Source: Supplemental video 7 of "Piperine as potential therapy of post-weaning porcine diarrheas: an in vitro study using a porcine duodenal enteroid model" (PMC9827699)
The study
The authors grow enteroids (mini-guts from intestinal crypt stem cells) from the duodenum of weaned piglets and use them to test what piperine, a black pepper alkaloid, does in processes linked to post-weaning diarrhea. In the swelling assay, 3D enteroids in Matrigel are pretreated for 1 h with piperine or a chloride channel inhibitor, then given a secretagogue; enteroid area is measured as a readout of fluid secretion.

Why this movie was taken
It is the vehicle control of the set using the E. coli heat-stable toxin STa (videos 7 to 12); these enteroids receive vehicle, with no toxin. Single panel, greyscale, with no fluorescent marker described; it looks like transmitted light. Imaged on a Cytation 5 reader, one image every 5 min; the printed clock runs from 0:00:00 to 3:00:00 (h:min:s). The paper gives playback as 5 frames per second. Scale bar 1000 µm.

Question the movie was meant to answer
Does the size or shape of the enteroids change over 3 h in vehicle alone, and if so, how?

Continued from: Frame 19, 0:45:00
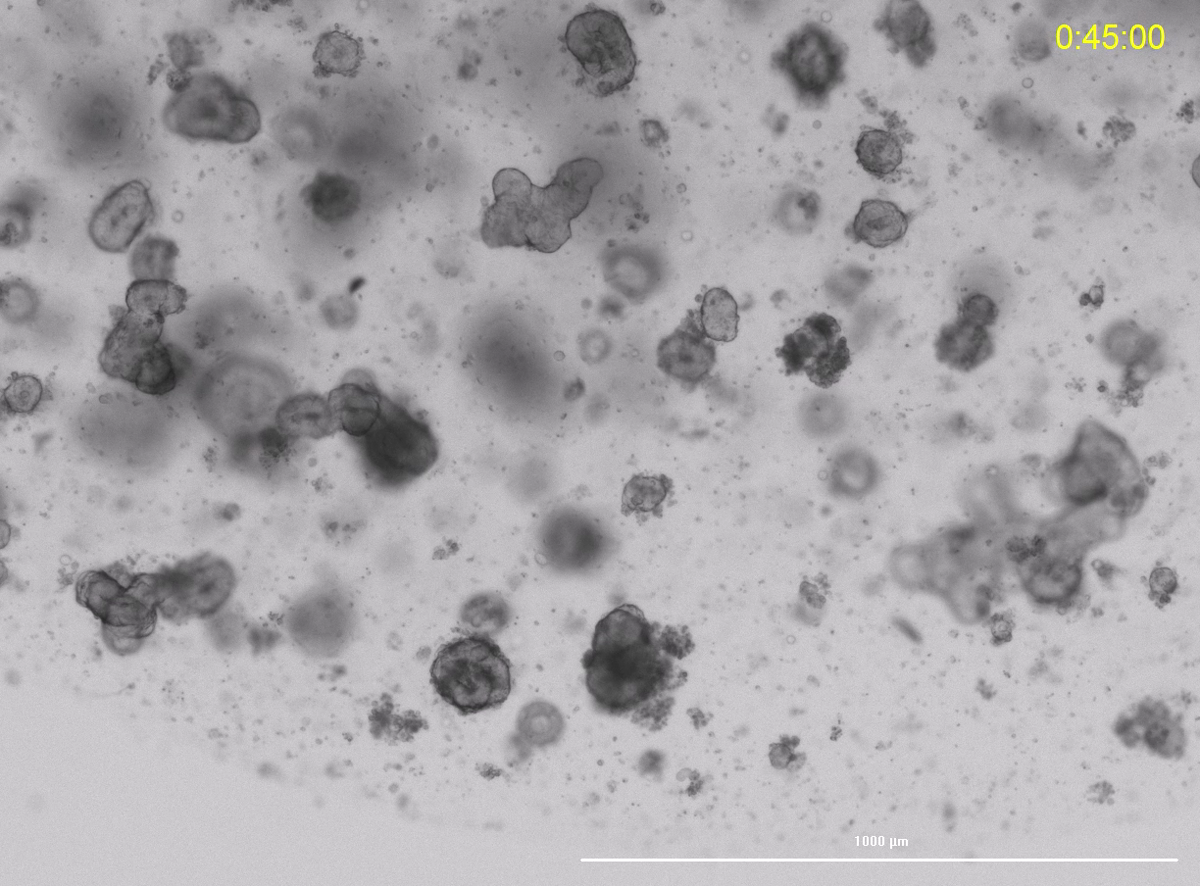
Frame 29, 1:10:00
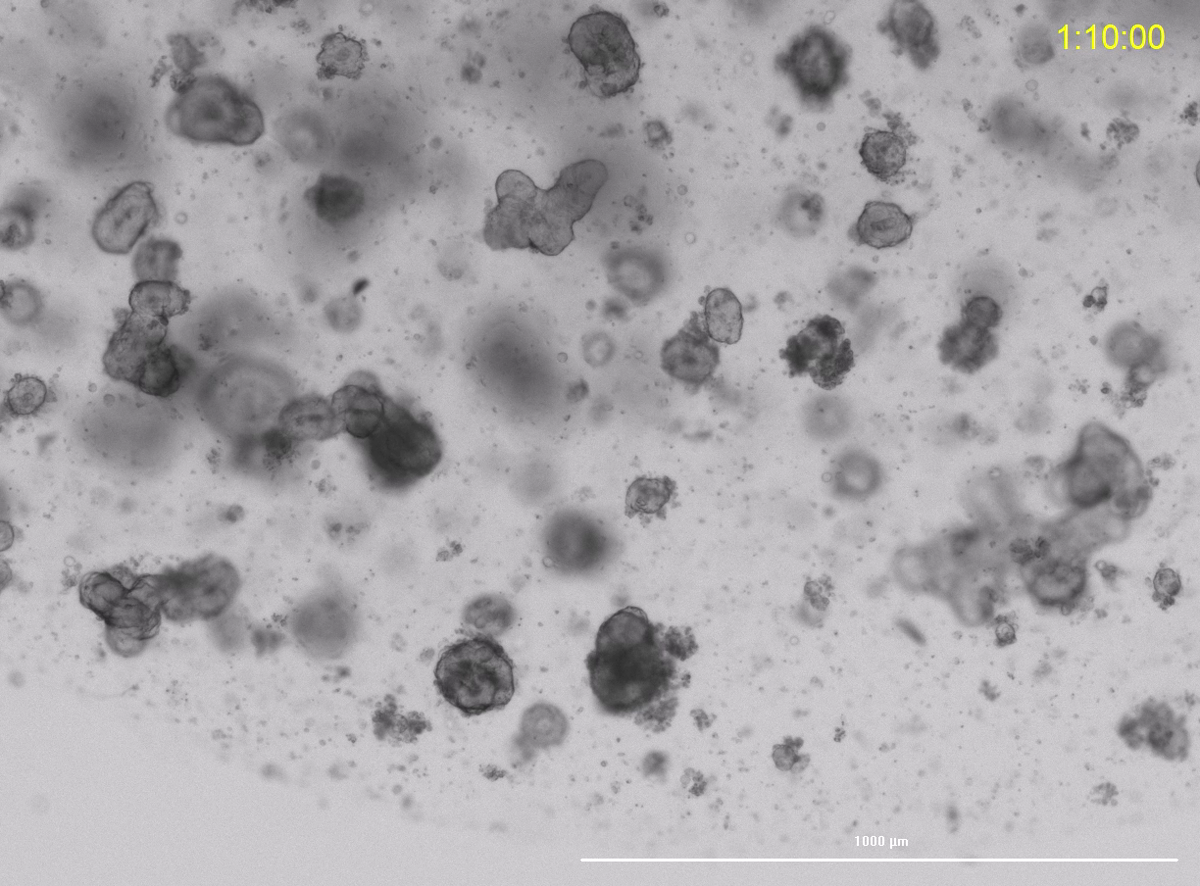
The enteroids still show no common swelling or collapse over these 25 minutes in vehicle. The folded enteroid remains about 130 µm across with internal folds visible, and the branched enteroid keeps its lobes and deep clefts. One cyst near the gel edge, just below the folded enteroid, does change: its pale centre narrows from roughly 35 to 20 µm while its outline, about 80 µm across, stays nearly the same. Other cysts at a similar blur keep their pale centres, so a change of focus across the field does not explain it. Its lumen may be closing or filling with cells, or this cyst alone may be tilting. Losing so small a lumen would shrink the cyst's diameter by only about 3%.

The dense enteroid beside the folded one also changes locally, as the thin, pale cap over its upper lobe becomes flatter. A small fluid space may be emptying there, or the lobe turning slightly.

The steady size now spans 70 minutes, long enough for forskolin, which raises cAMP, to swell many CFTR-competent intestinal organoids in other work. Resting secretion here is therefore probably low or offset by absorption and leak, though without a secretagogue the movie cannot show whether these enteroids are able to swell.

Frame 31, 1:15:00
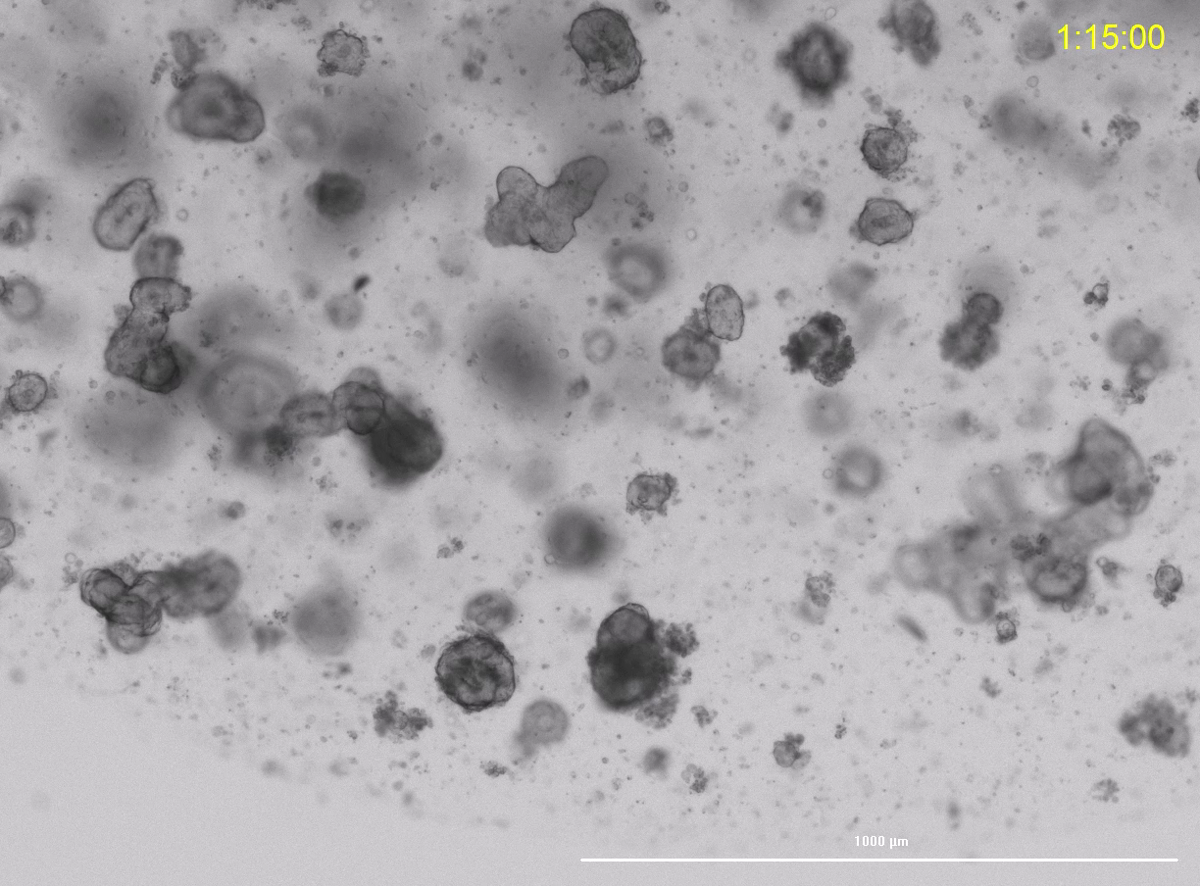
The enteroids again keep their volume between 1:10 and 1:15 in vehicle, so whatever fluid the duodenal epithelium secretes at rest is still too little, or too closely matched by absorption and leak, to stretch its wall visibly in five minutes. The folded enteroid stays about 130 µm across with its folds in place, the branched enteroid keeps its clefts, and the small cyst over the large dense body keeps its outline. Neighbours hold their spacing while the whole culture shifts slightly together.

The cyst near the gel edge continues to lose its pale centre, now only a faint small disc, without a visible change in its outer width. This fits a narrowing or filling lumen, or a slow tilt of this one cyst. The dark, knobbly cluster keeps the same parts and the same outer edge; its pale gap looks clearer only because the whole image is slightly more detailed in this frame, so it is not evidence that its cells are loosening. The rough-edged small enteroids keep their attached fragments, with no sign of progressive damage.

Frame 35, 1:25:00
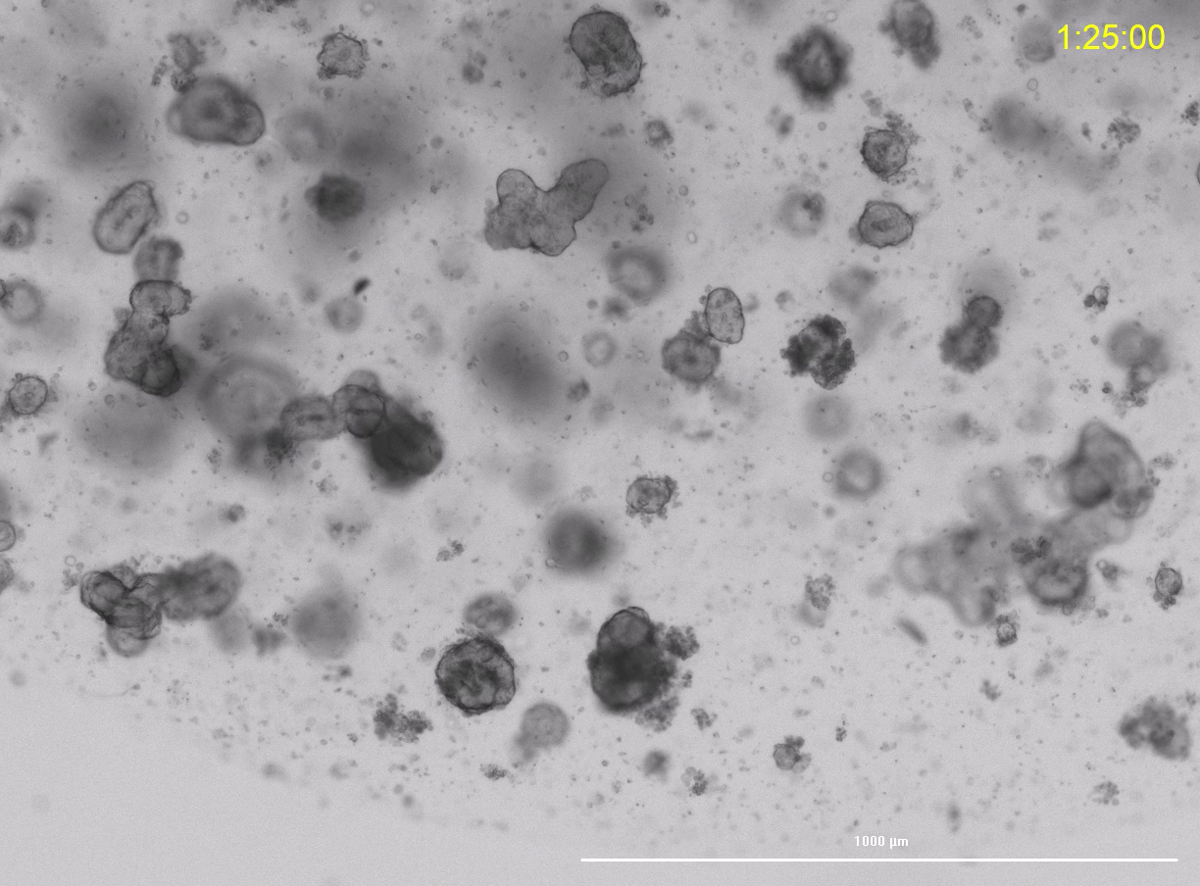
The enteroids show no visible swelling between 1:15 and 1:25 in vehicle, but the clearest outlines are now slightly larger than in the first half hour. The folded enteroid's area is up by about 1%, and the body of the branched enteroid, the small oval enteroid and two small round ones are up by roughly 1–5%. Each gain is close to the limit of what these outlines resolve. Debris and gel do not spread apart in the same way, so magnification is not the cause. A small excess of resting secretion over absorption and leak, growth of the epithelium, or both could do this.

The cyst near the gel edge has almost lost its pale centre at nearly constant outer width, continuing in the same direction. The dark, knobbly cluster keeps its outer edge and its gap has not widened, so its cells are not visibly loosening. Rough-edged small enteroids keep their attached fragments without obvious further breakup, and the clump beside one of them is becoming looser and more spread out. The folded enteroid's inner lines still do not flatten against its wall.

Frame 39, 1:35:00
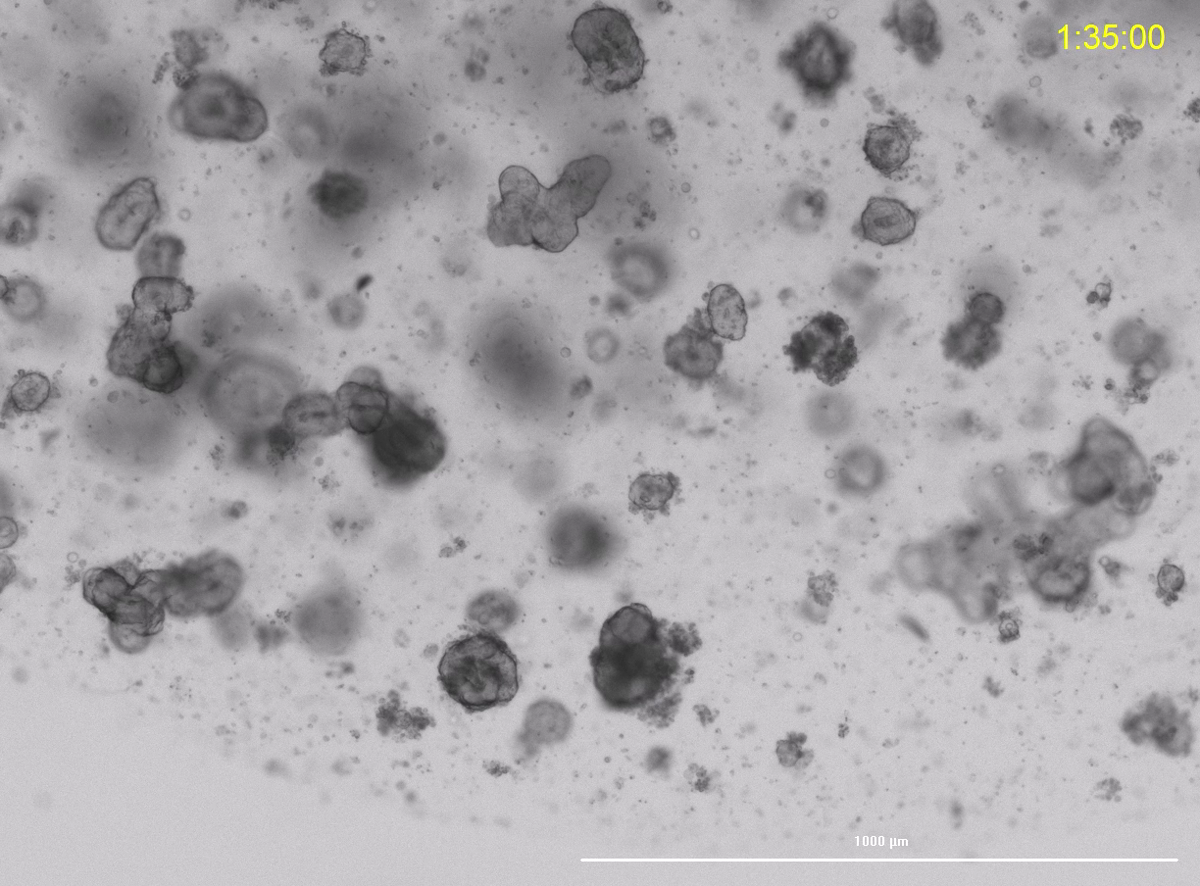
The enteroids pass the halfway point in vehicle with no net fluid gain or loss large enough to see between 1:25 and 1:35, so resting secretion in this duodenal epithelium still nearly balances absorption and leak. The folded enteroid remains about 130 µm across with its folds present, the branched enteroid keeps its lobes and clefts, and the small cyst over the large dense body keeps its rim. Enteroids and debris share the same small displacement, so it is not epithelial migration.

The pale centre of the cyst near the gel edge can no longer be told from its wall, while its outer width is close to where it started. If this is lumen closure rather than tilt, one enteroid is losing luminal space while others hold or slightly gain area, so the culture is not responding as a unit. The dark, knobbly cluster keeps its gaps and outer edge unchanged. The folded enteroid's dark lines do not flatten toward the wall, and the rough-edged small enteroids keep their attached fragments.

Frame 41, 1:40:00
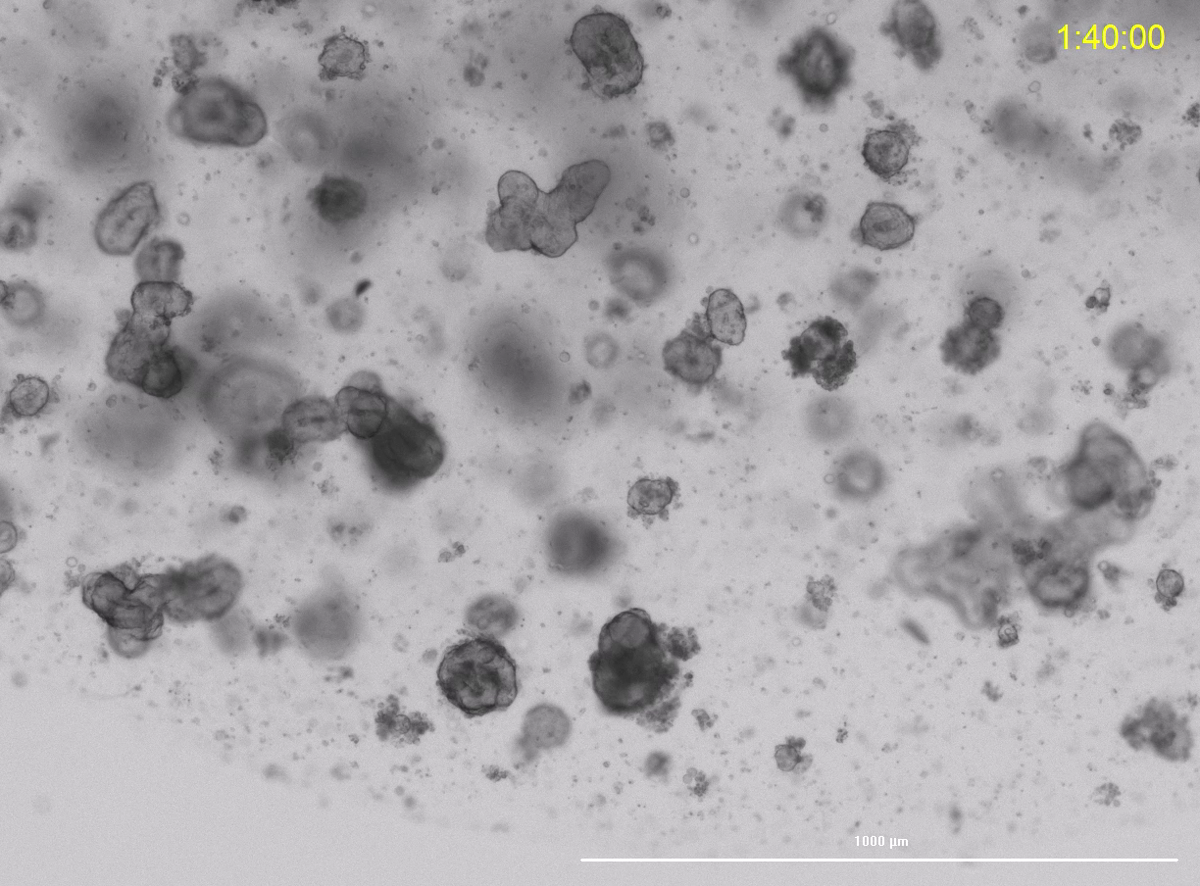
The enteroids neither gain nor lose visible volume between 1:35 and 1:40 in vehicle, so resting fluid secretion remains too low, or too closely offset by absorption and leak, to stretch the duodenal wall noticeably in five minutes. The folded enteroid stays about 130 µm across with its folds present, and the branched enteroid keeps its clefts. In the dense enteroid beside the folded one, the pale, round compartment of the upper lobe has a clearer edge but is no wider, and the thin cap above it is now low and flat. The whole image is slightly more detailed in this frame, which sharpens every edge, so the clearer compartment is not evidence of a filling lumen. The flatter cap is a change of shape, and may reflect a small fluid space emptying or the lobe turning.

The dark, knobbly cluster keeps its parts and outer edge, and its gap is no wider. Fragments remain attached to the rough-edged small enteroids, with no clear new shedding. All neighbours keep their spacing through a small common shift, so the epithelium shows no common response.

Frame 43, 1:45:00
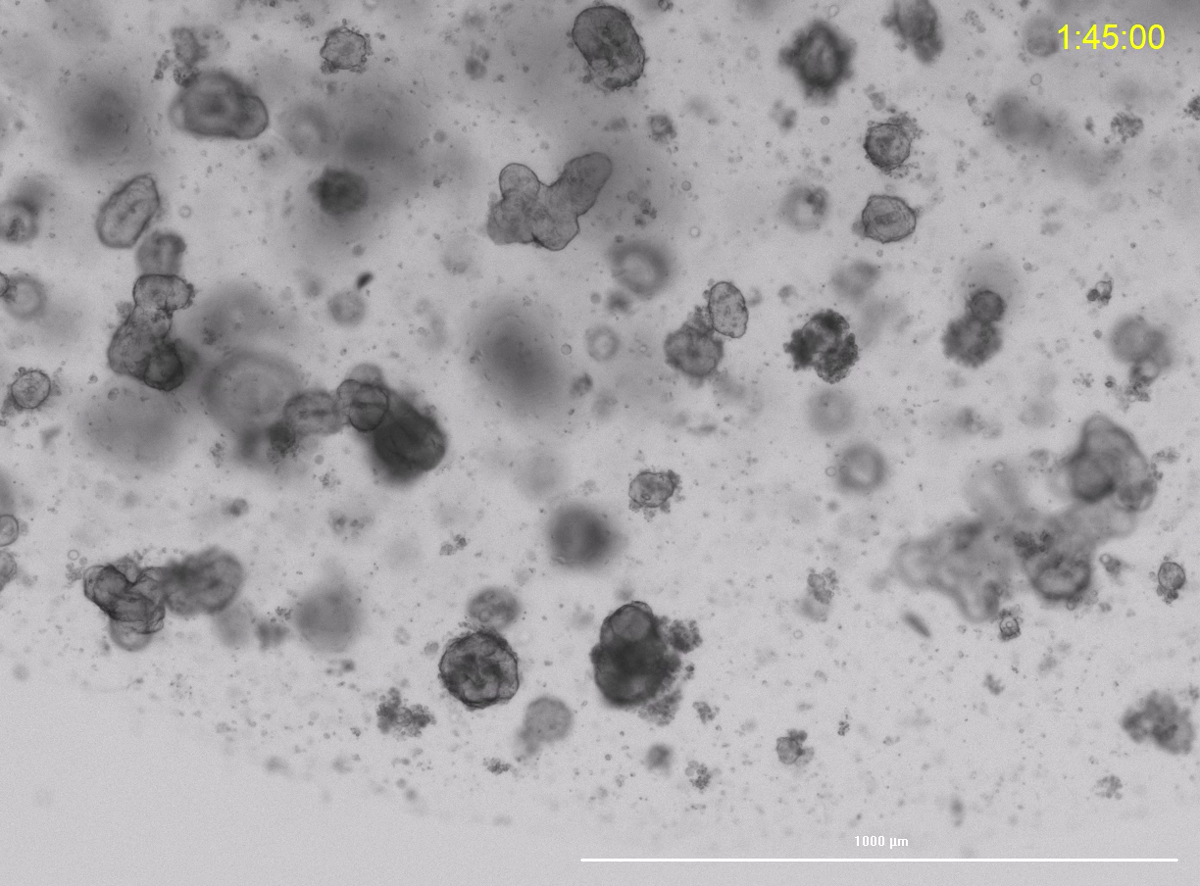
The enteroids hold their volume again between 1:40 and 1:45 in vehicle, so resting secretion by the duodenal epithelium still does not outrun absorption and leak by enough to stretch the wall visibly. The folded enteroid stays about 130 µm across with its folds present, the branched enteroid keeps its clefts, and the small cyst over the large dense body keeps its round rim. The whole culture, fragments included, shifts together a little, so this is not cell migration.

In the dense enteroid beside the folded one, the pale compartment keeps a rounded boundary but is no wider, so its lumen is not visibly filling. Its outline has been settling gradually while the cap above it flattened and the rest of the field stayed equally sharp, so a slow change in the lobe's shape or tilt fits better than a change of focus. The lines inside the folded enteroid do not flatten, and the dark, knobbly cluster keeps its outer edge. Rough-edged enteroids retain their attached fragments, with no clear new shedding.

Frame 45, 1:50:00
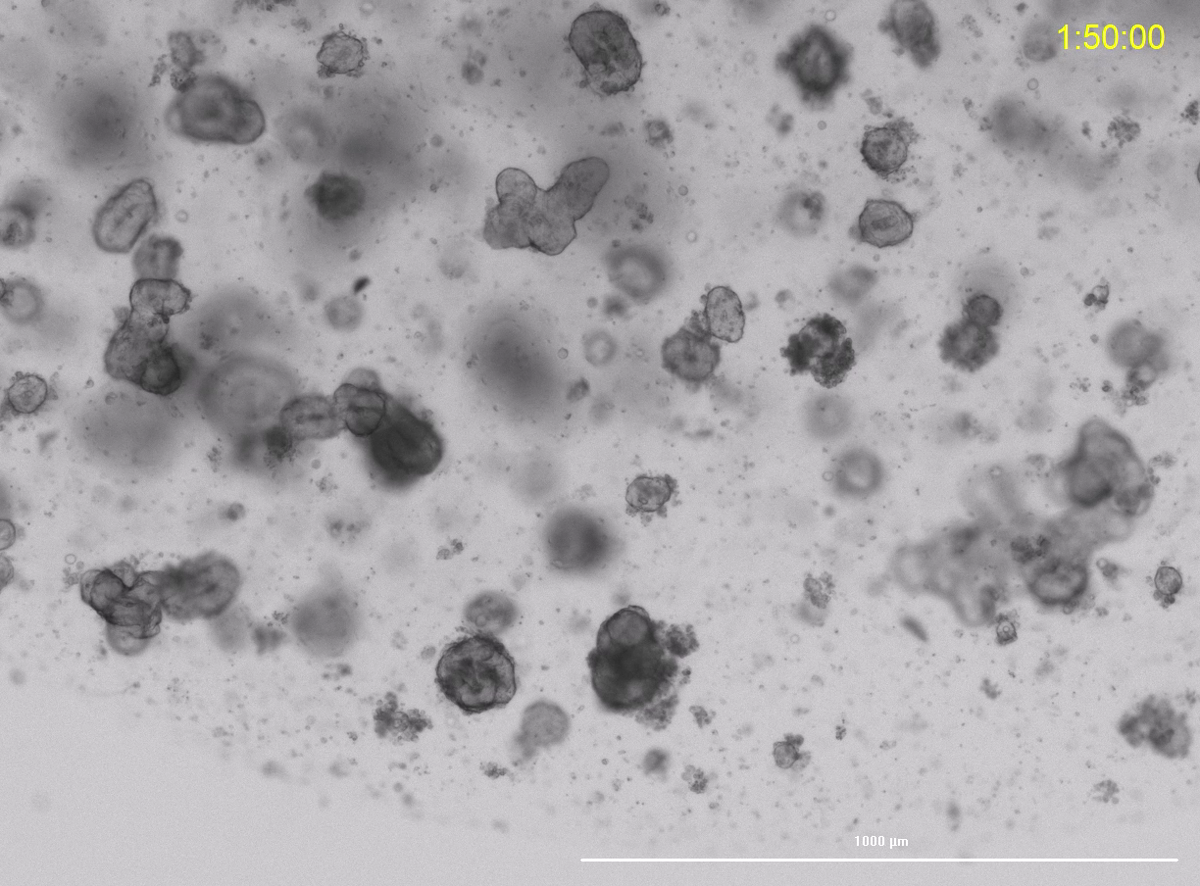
The enteroids still show no measurable net fluid gain or loss between 1:45 and 1:50 in vehicle, so resting secretion remains low or balanced by absorption and leak. The folded enteroid stays about 130 µm across with its folds present, the branched enteroid keeps its clefts, and the pale compartment of the neighbouring dense enteroid is no wider. All of them share one small displacement with the debris.

The small cyst over the large dense body and the enteroid beside it each keep a dark, slit-like line across the middle. This may be a narrow lumen between closely apposed walls, or shed material within it. If it is a narrow lumen, secretion would be expected to open the slit, perhaps before the outline grew, and neither slit has visibly widened. The folded enteroid's internal lines differ slightly again without flattening, and the rough-edged enteroids keep their fragments, with no clear new shedding.

